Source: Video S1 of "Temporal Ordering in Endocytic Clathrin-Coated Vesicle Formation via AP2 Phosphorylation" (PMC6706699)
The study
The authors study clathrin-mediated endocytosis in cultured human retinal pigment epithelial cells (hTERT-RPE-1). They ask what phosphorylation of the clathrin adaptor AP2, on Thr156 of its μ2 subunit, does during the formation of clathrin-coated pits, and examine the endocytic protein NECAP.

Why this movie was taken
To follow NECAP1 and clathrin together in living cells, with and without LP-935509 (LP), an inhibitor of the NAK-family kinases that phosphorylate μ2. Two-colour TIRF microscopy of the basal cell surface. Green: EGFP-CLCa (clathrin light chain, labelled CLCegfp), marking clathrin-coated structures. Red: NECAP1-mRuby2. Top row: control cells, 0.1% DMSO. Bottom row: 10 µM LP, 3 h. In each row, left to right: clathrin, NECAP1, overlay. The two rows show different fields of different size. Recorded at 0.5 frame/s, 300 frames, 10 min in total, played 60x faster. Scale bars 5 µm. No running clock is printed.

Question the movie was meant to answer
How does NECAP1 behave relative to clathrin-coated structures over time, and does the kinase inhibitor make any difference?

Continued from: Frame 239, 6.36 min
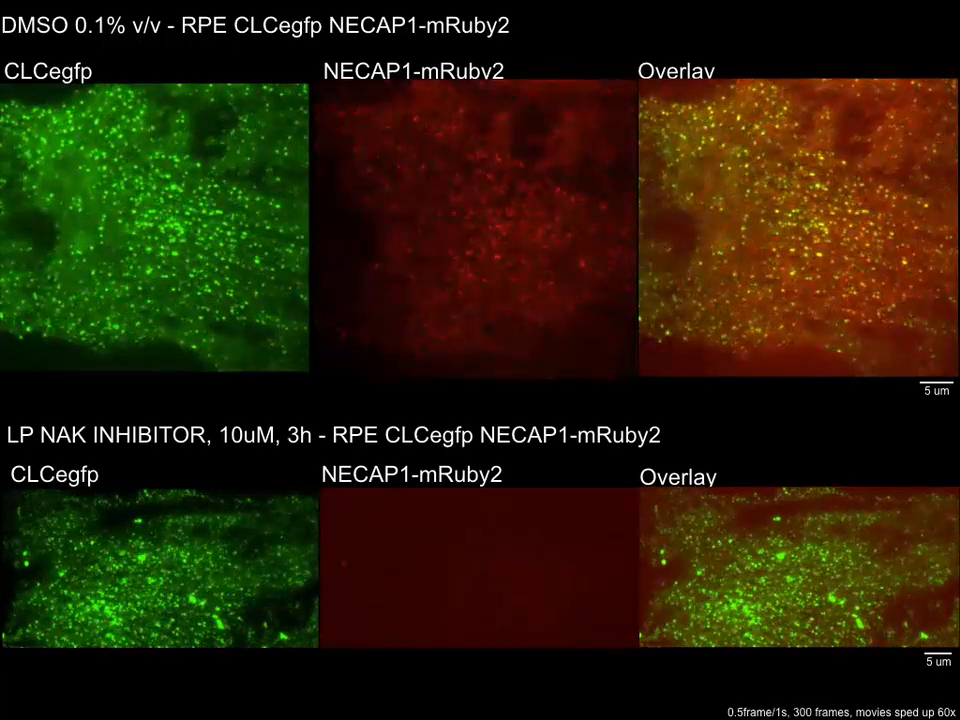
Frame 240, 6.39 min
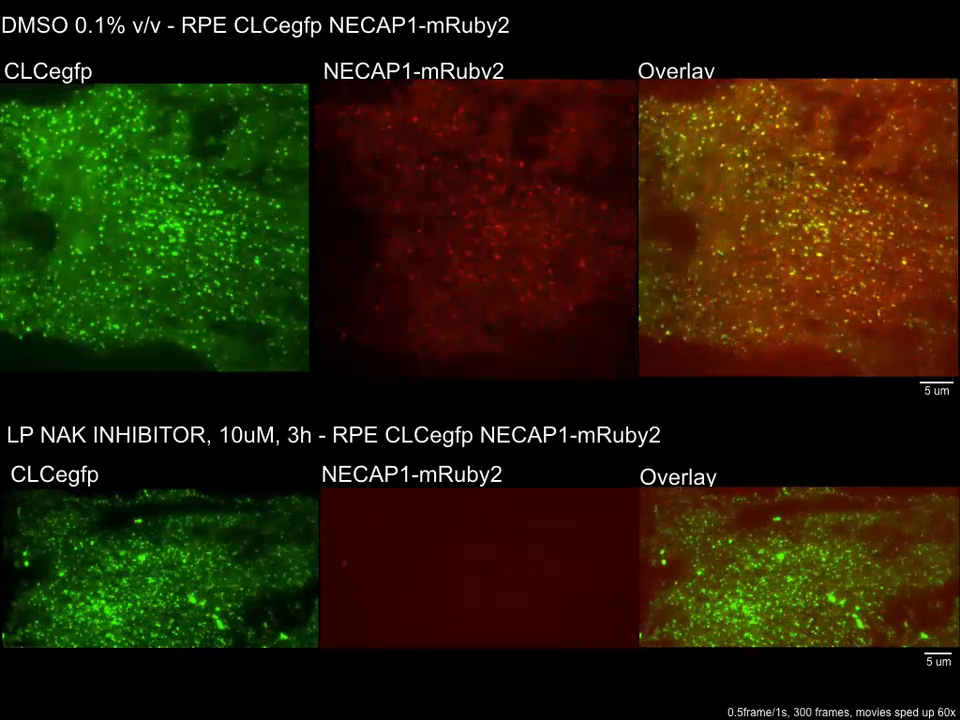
The control cell's coats are effectively unchanged over these two to three seconds of replayed recording, as expected for pits that take tens of seconds or more to mature: clathrin spots match almost one for one, including those in the central cluster. NECAP1 stays on the central coats. Its puncta look crisper and more numerous across the cell at once while the clathrin pattern holds steady, so this is a compression step rather than a burst of recruitment.

In the LP-treated cell, clathrin patches and small spots keep their places and NECAP1 remains undetectable at coats. Its NECAP1 channel is not clipped to black but is almost flat, with at most a very weak rise over the cell, and it sits on a brighter floor than the control's, so the two rows were scaled differently. Because that glow does not fade while the control's haze bleaches, it is mostly offset. Low expression, or contrast too weak to show a faint cell, still competes with lost phospho-μ2-dependent recruitment.

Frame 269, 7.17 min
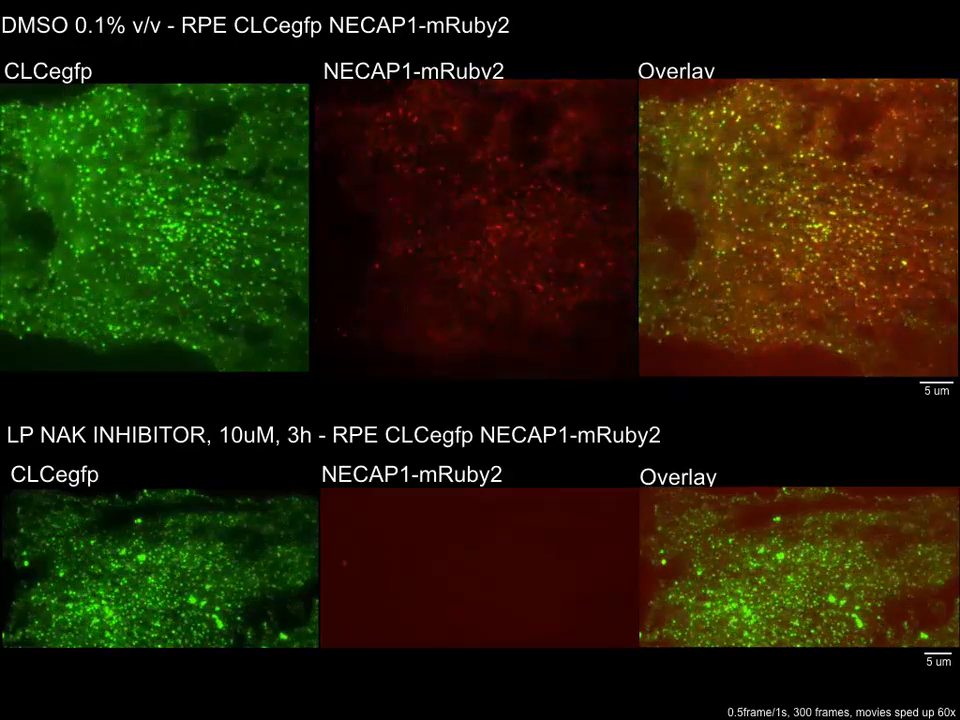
The control cell is seen again exchanging many individual coats over about 77 seconds from the first two minutes of the recording, while its overall population stays steady. The central group stays populated as some clathrin spots fade and others appear, again fitting a zone of repeated pit initiation. NECAP1 is on coats there, and distinct puncta are also visible over clathrin in the lobe above the dark notch, so its recruitment is not confined to the cell centre. These puncta are clear because this is the early, least bleached part of the recording; the haze between them fades by about 30 per cent as bleaching proceeds, so sharper puncta need not mean that cytosolic NECAP1 has moved onto coats.

In the LP-treated cell, the large clathrin patches hold their positions while some smaller spots among them rearrange, without detectable NECAP1. This supports the view that NECAP1 enrichment, rather than clathrin assembly itself, depends on NAK activity, but it is the same stretch seen before and adds no further observation time. Low expression in this cell remains unexcluded.

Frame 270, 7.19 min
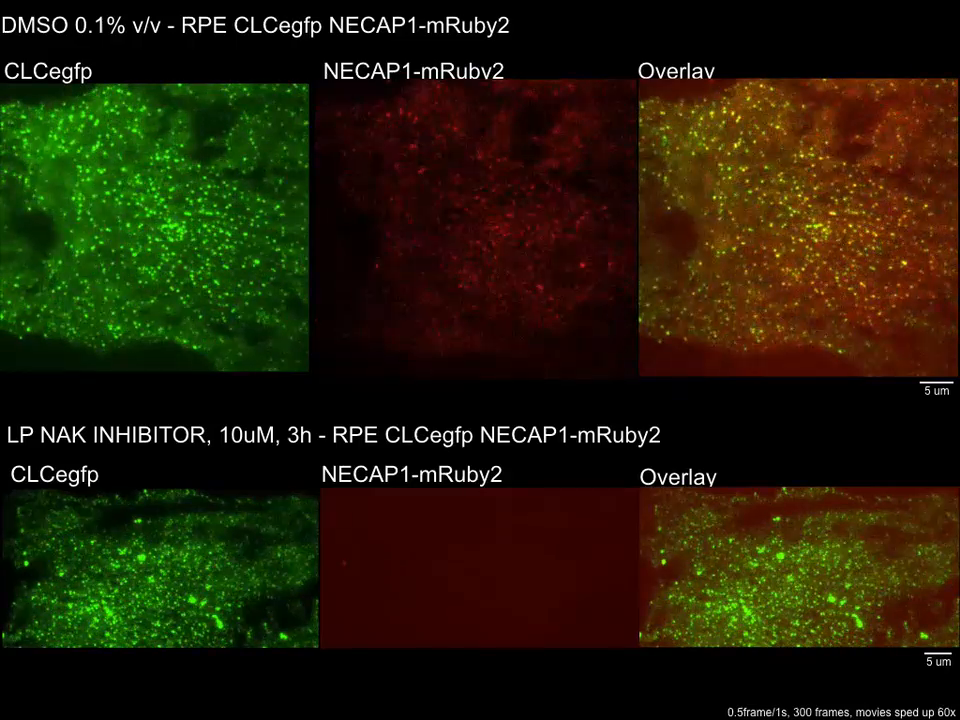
The coats in both cells hold steady over these two to three seconds of replayed recording, too short for a pit to progress visibly. In the control cell, clathrin spots match almost one for one, including the central group. NECAP1 remains on coats there, with the brightest punctum toward the far side of the cell staying in place. Its puncta in the lobe above the dark notch lose brightness and crispness together with those elsewhere, while the clathrin under them is unchanged. Simultaneous release from unrelated coats is improbable, so this is a compression step, and the brightness of weak outlying puncta should not be used to compare recruitment between regions.

In the LP-treated cell, large clathrin patches and small spots keep their places and NECAP1 still does not gather at either, leaving lost recruitment and low expression unresolved.

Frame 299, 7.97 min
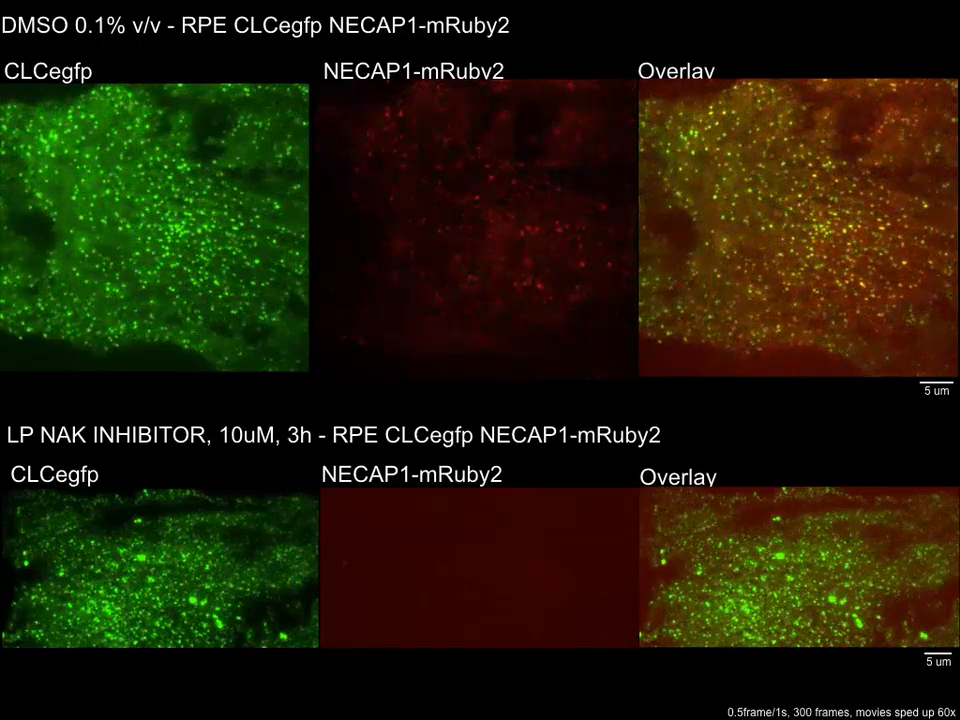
The control cell exchanges its coats one at a time in this replayed stretch, about two to a little over three minutes into the recording. Over about 77 seconds some central clathrin spots fade and others persist, with only a slight fall in the central group, while coats in the lobe above the dark notch brighten and the group beside the notch begins to gain clathrin. These small, separate trends again fit pits with independent fates.

NECAP1 stays on coats while some of its occupied sites change. The bright punctum toward the far side of the cell appears to fade after roughly the first third and then partly recovers, but the clathrin at its site does not change and the same seconds on the first showing have no such dip. That makes compression the likelier cause than NECAP1 leaving its coat. In the lobe, a few bright clathrin spots end with little NECAP1 signal beside them. They may be at a different stage, but NECAP1 is dimmer on that side overall.

In the LP-treated cell, large clathrin patches persist and smaller spots rearrange modestly. NECAP1 still gathers at neither, and low expression remains possible.

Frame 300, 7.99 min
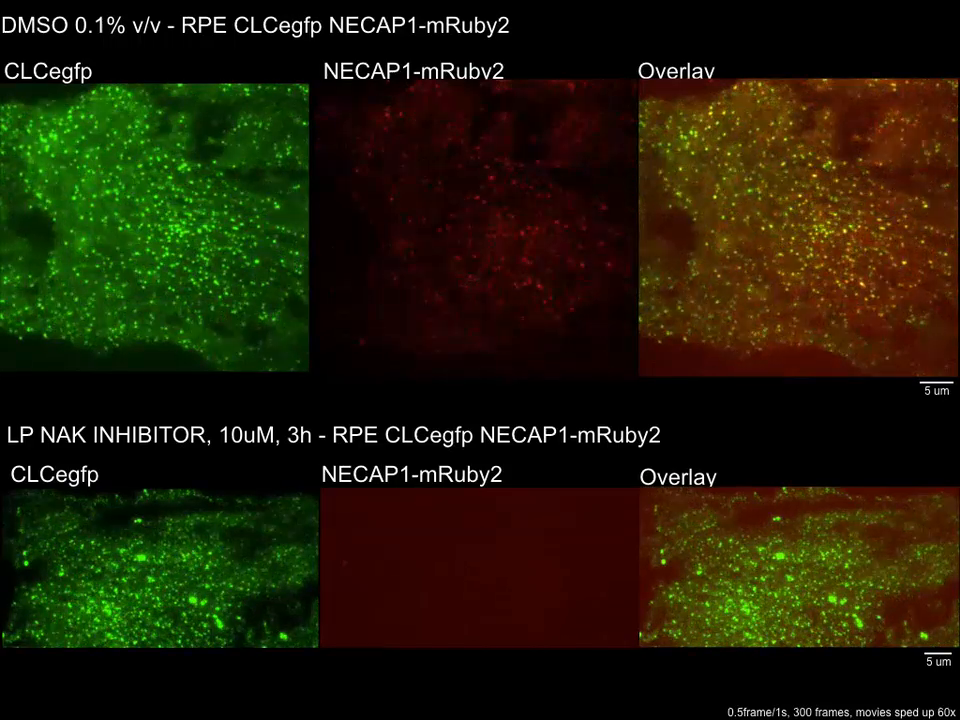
The coats in both cells are essentially unchanged over these two to three seconds of replayed recording, a small fraction of a pit's usual lifetime. In the control cell, clathrin spots match almost one for one, including the central group, so no wave of assembly or internalisation has occurred.

NECAP1 remains on central coats. Its puncta there become finer and more numerous while those in the lobe above the notch fade, all in one step over steady clathrin. NECAP1 is unlikely to redistribute between regions that fast, so this is a compression refresh. Because that refresh alters individual puncta differently, neither a single fading punctum nor a NECAP1-poor clathrin spot in the lobe can be read as NECAP1 leaving its coat.

In the LP-treated cell, clathrin patches and small spots hold their places and NECAP1 still does not gather at either.

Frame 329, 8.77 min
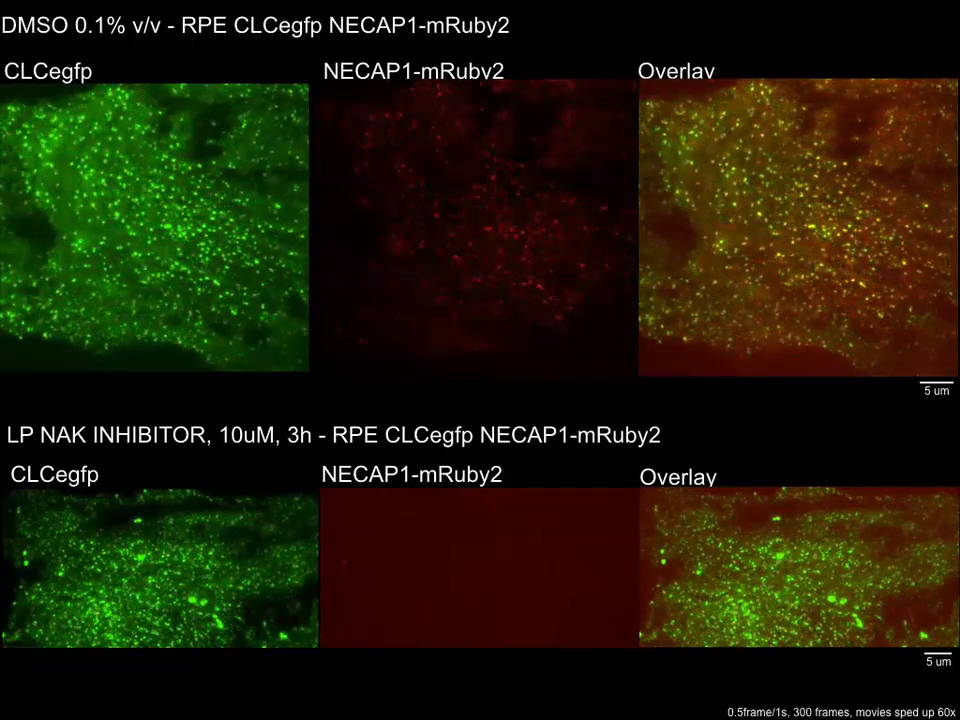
The control cell loosens its central coat group while a small group assembles beside the dark notch, so coat assembly is regulated locally. This is a second showing of about 3.3 to 4.6 min of the recording, and the notch group is the one already seen building before, not a new event. Over about 77 seconds the central clathrin falls by nearly a fifth as individual spots fade or are replaced. The notch group nearly doubles in clathrin, mainly from about 8.2 to 8.4 min on the label, and persists to the end. Several pits starting close together, or clathrin adding to coats already there, could produce this.

NECAP1 shows weak puncta at that group in its own channel, so the build-up is probably not clathrin alone; the overlay tint is not evidence either way. NECAP1 also stays on many central coats as their pattern changes, consistent with repeated recruitment through AP2.

In the LP-treated cell, the largest clathrin patches hold while smaller spots rearrange around them. Neither gains detectable NECAP1, again fitting a requirement for NAK activity, with low expression still unexcluded.

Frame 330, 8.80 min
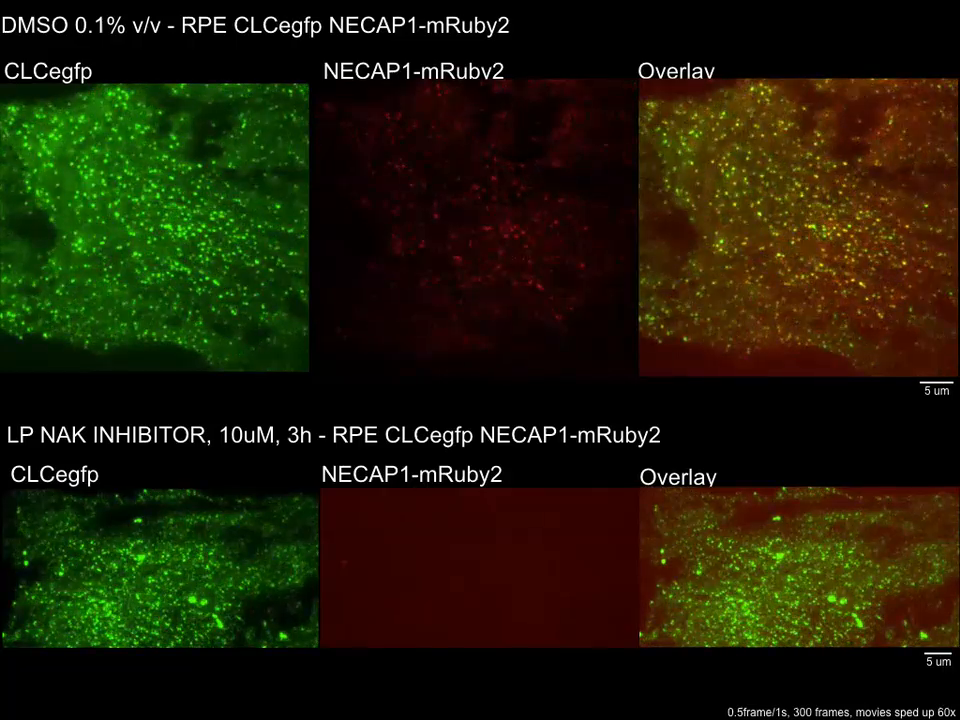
The coats in both cells are essentially unchanged over these two to three seconds of replayed recording, too short for a pit to progress visibly. In the control cell, clathrin spots match almost one for one, including the loosened central group and the brightened group beside the dark notch, so that build-up was not a momentary flicker.

NECAP1 remains on central coats. Its puncta soften across the cell together, and many overlay spots change tint at once while clathrin holds steady, so this is a compression step rather than release from coats. The faint puncta at the notch group in NECAP1's own channel remain the better, though still modest, evidence that it accompanies those coats.

In the LP-treated cell, clathrin patches and small spots keep their places without detectable NECAP1, which leaves lost recruitment and low expression unresolved.

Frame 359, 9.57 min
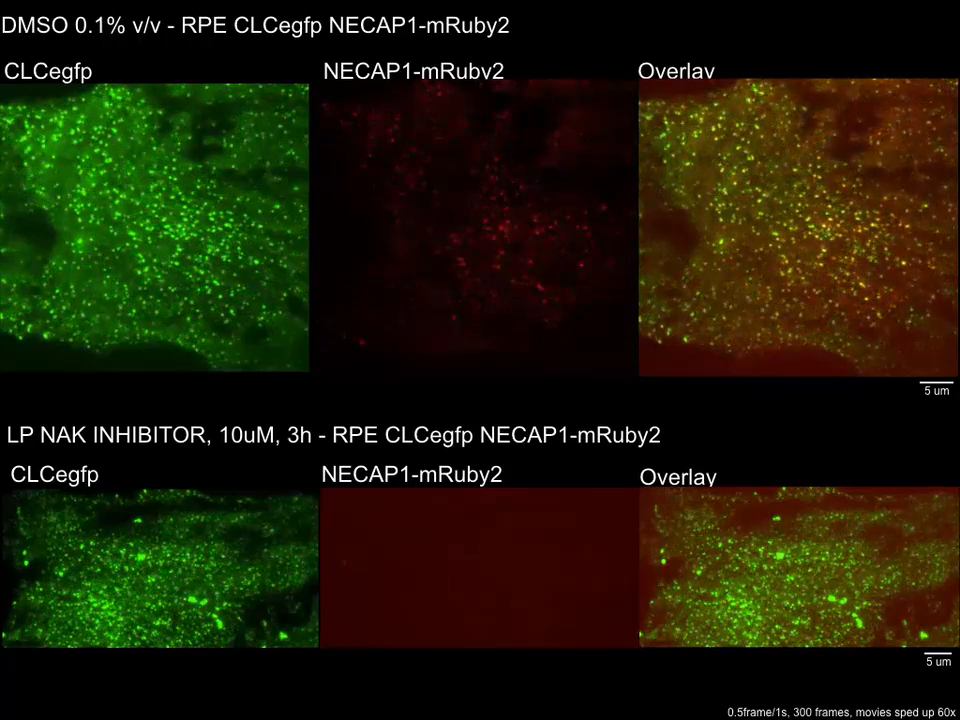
The control cell finishes some coats and starts others while its overall clathrin population stays steady, in a replay of about 4.6 to 5.9 min of the recording. Over about 77 seconds the group beside the dark notch keeps most of its clathrin and only begins to thin toward the end, so its build-up lasts two to three minutes of recorded time. Neighbouring pits that start close together and end separately could sustain it that long, as could a longer-lived lattice, and fading cannot distinguish internalisation from abortion. The central group regains some clathrin as its spots are partly replaced.

NECAP1 remains concentrated on central coats, where its puncta end in a changed pattern. Their extra crispness and the darker surroundings reflect video encoding and bleaching, so they do not show that more NECAP1 has bound, and the changed pattern alone is weak evidence of renewed recruitment.

In the LP-treated cell, the large clathrin patches persist while smaller spots rearrange around them, and neither gains NECAP1. Because the first showing already covered the whole recording without NECAP1 reaching coats, a missed recruitment phase within these ten minutes is unlikely. That fits a requirement for NAK activity, though low expression is still possible.

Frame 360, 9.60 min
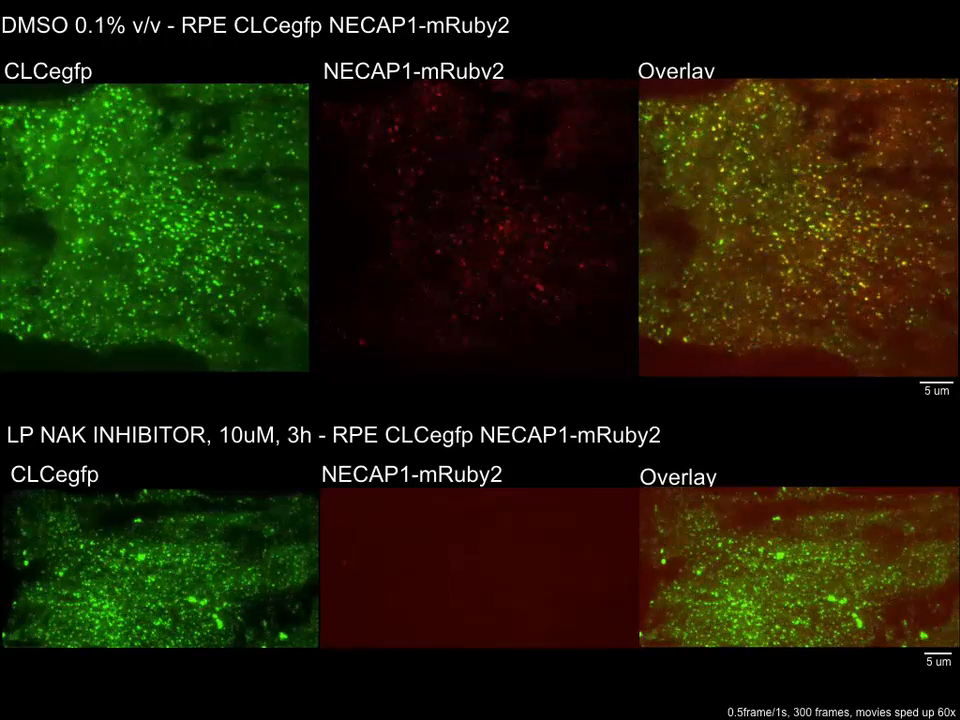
The coats in both cells hold essentially steady over these two to three seconds of replayed recording, since a pit needs tens of seconds or more to assemble and leave. In the control cell, clathrin spots match almost one for one, both in the centre and among the coats still grouped beside the dark notch.

NECAP1 remains on central coats, but its puncta there soften while fainter ones emerge in the lobe above the notch, where many overlay spots also shift toward a mixed tint at once. Unrelated coats would not exchange NECAP1 together this fast over unchanged clathrin, so this is a compression refresh. NECAP1's continued coincidence with changing clathrin over minutes is firmer evidence of recruitment than any change in its punctum pattern within one step.

In the LP-treated cell, clathrin patches and small spots keep their places without detectable NECAP1, leaving lost recruitment and low expression unresolved.

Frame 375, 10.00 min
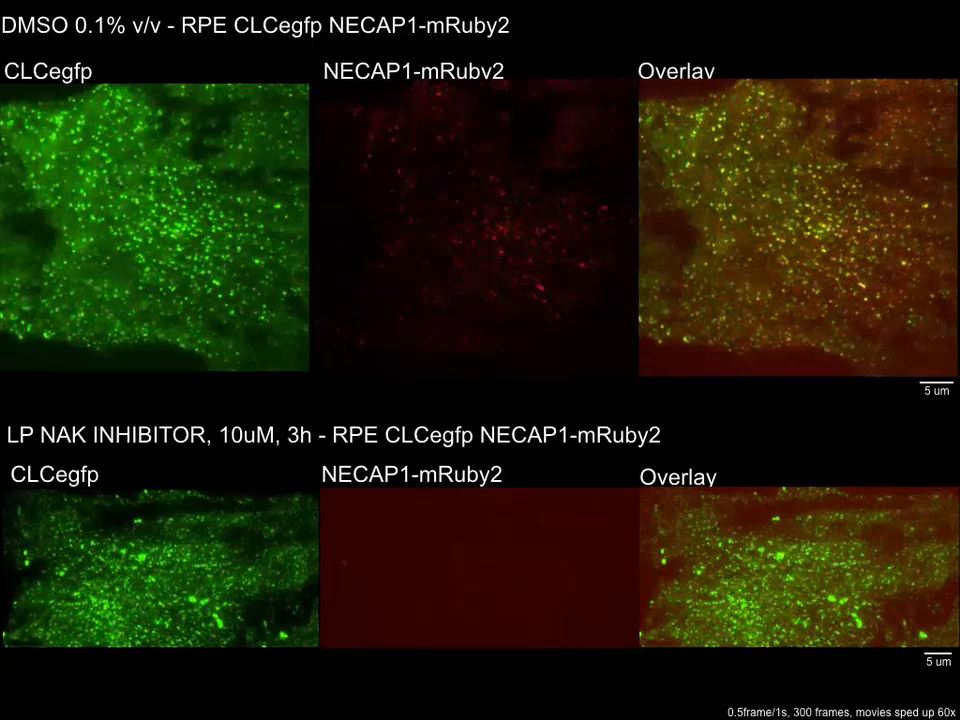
The control cell is last seen still exchanging coats individually, but this is a replay that stops at about 6.6 min of the recording, whose true end was shown at 5.96 min. Over about 40 seconds many clathrin spots persist, while others fade or appear in the central group, with no synchronous wave of assembly or loss. The group beside the dark notch loses more than a third of its clathrin. NECAP1 stays concentrated on central coats, and a bright, elongated punctum on their lower flank remains throughout over a matching clathrin structure. On the first showing that site kept both proteins for several minutes, so NECAP1 can occupy a long-lived coat, or successive coats at one place. Weaker puncta vary with encoding, so they say little about binding or release.

In the LP-treated cell, the large clathrin patches remain fixed and smaller spots change modestly, still without NECAP1 gathering at either.

Over the recording, NECAP1 has tracked changing coats in the control but not under LP, where clathrin still assembles. The probable explanation is that NECAP1 binds AP2 carrying phosphorylated μ2. One cell per condition cannot exclude low expression, and NECAP1's arrival at any single coat remains too dim to time here.

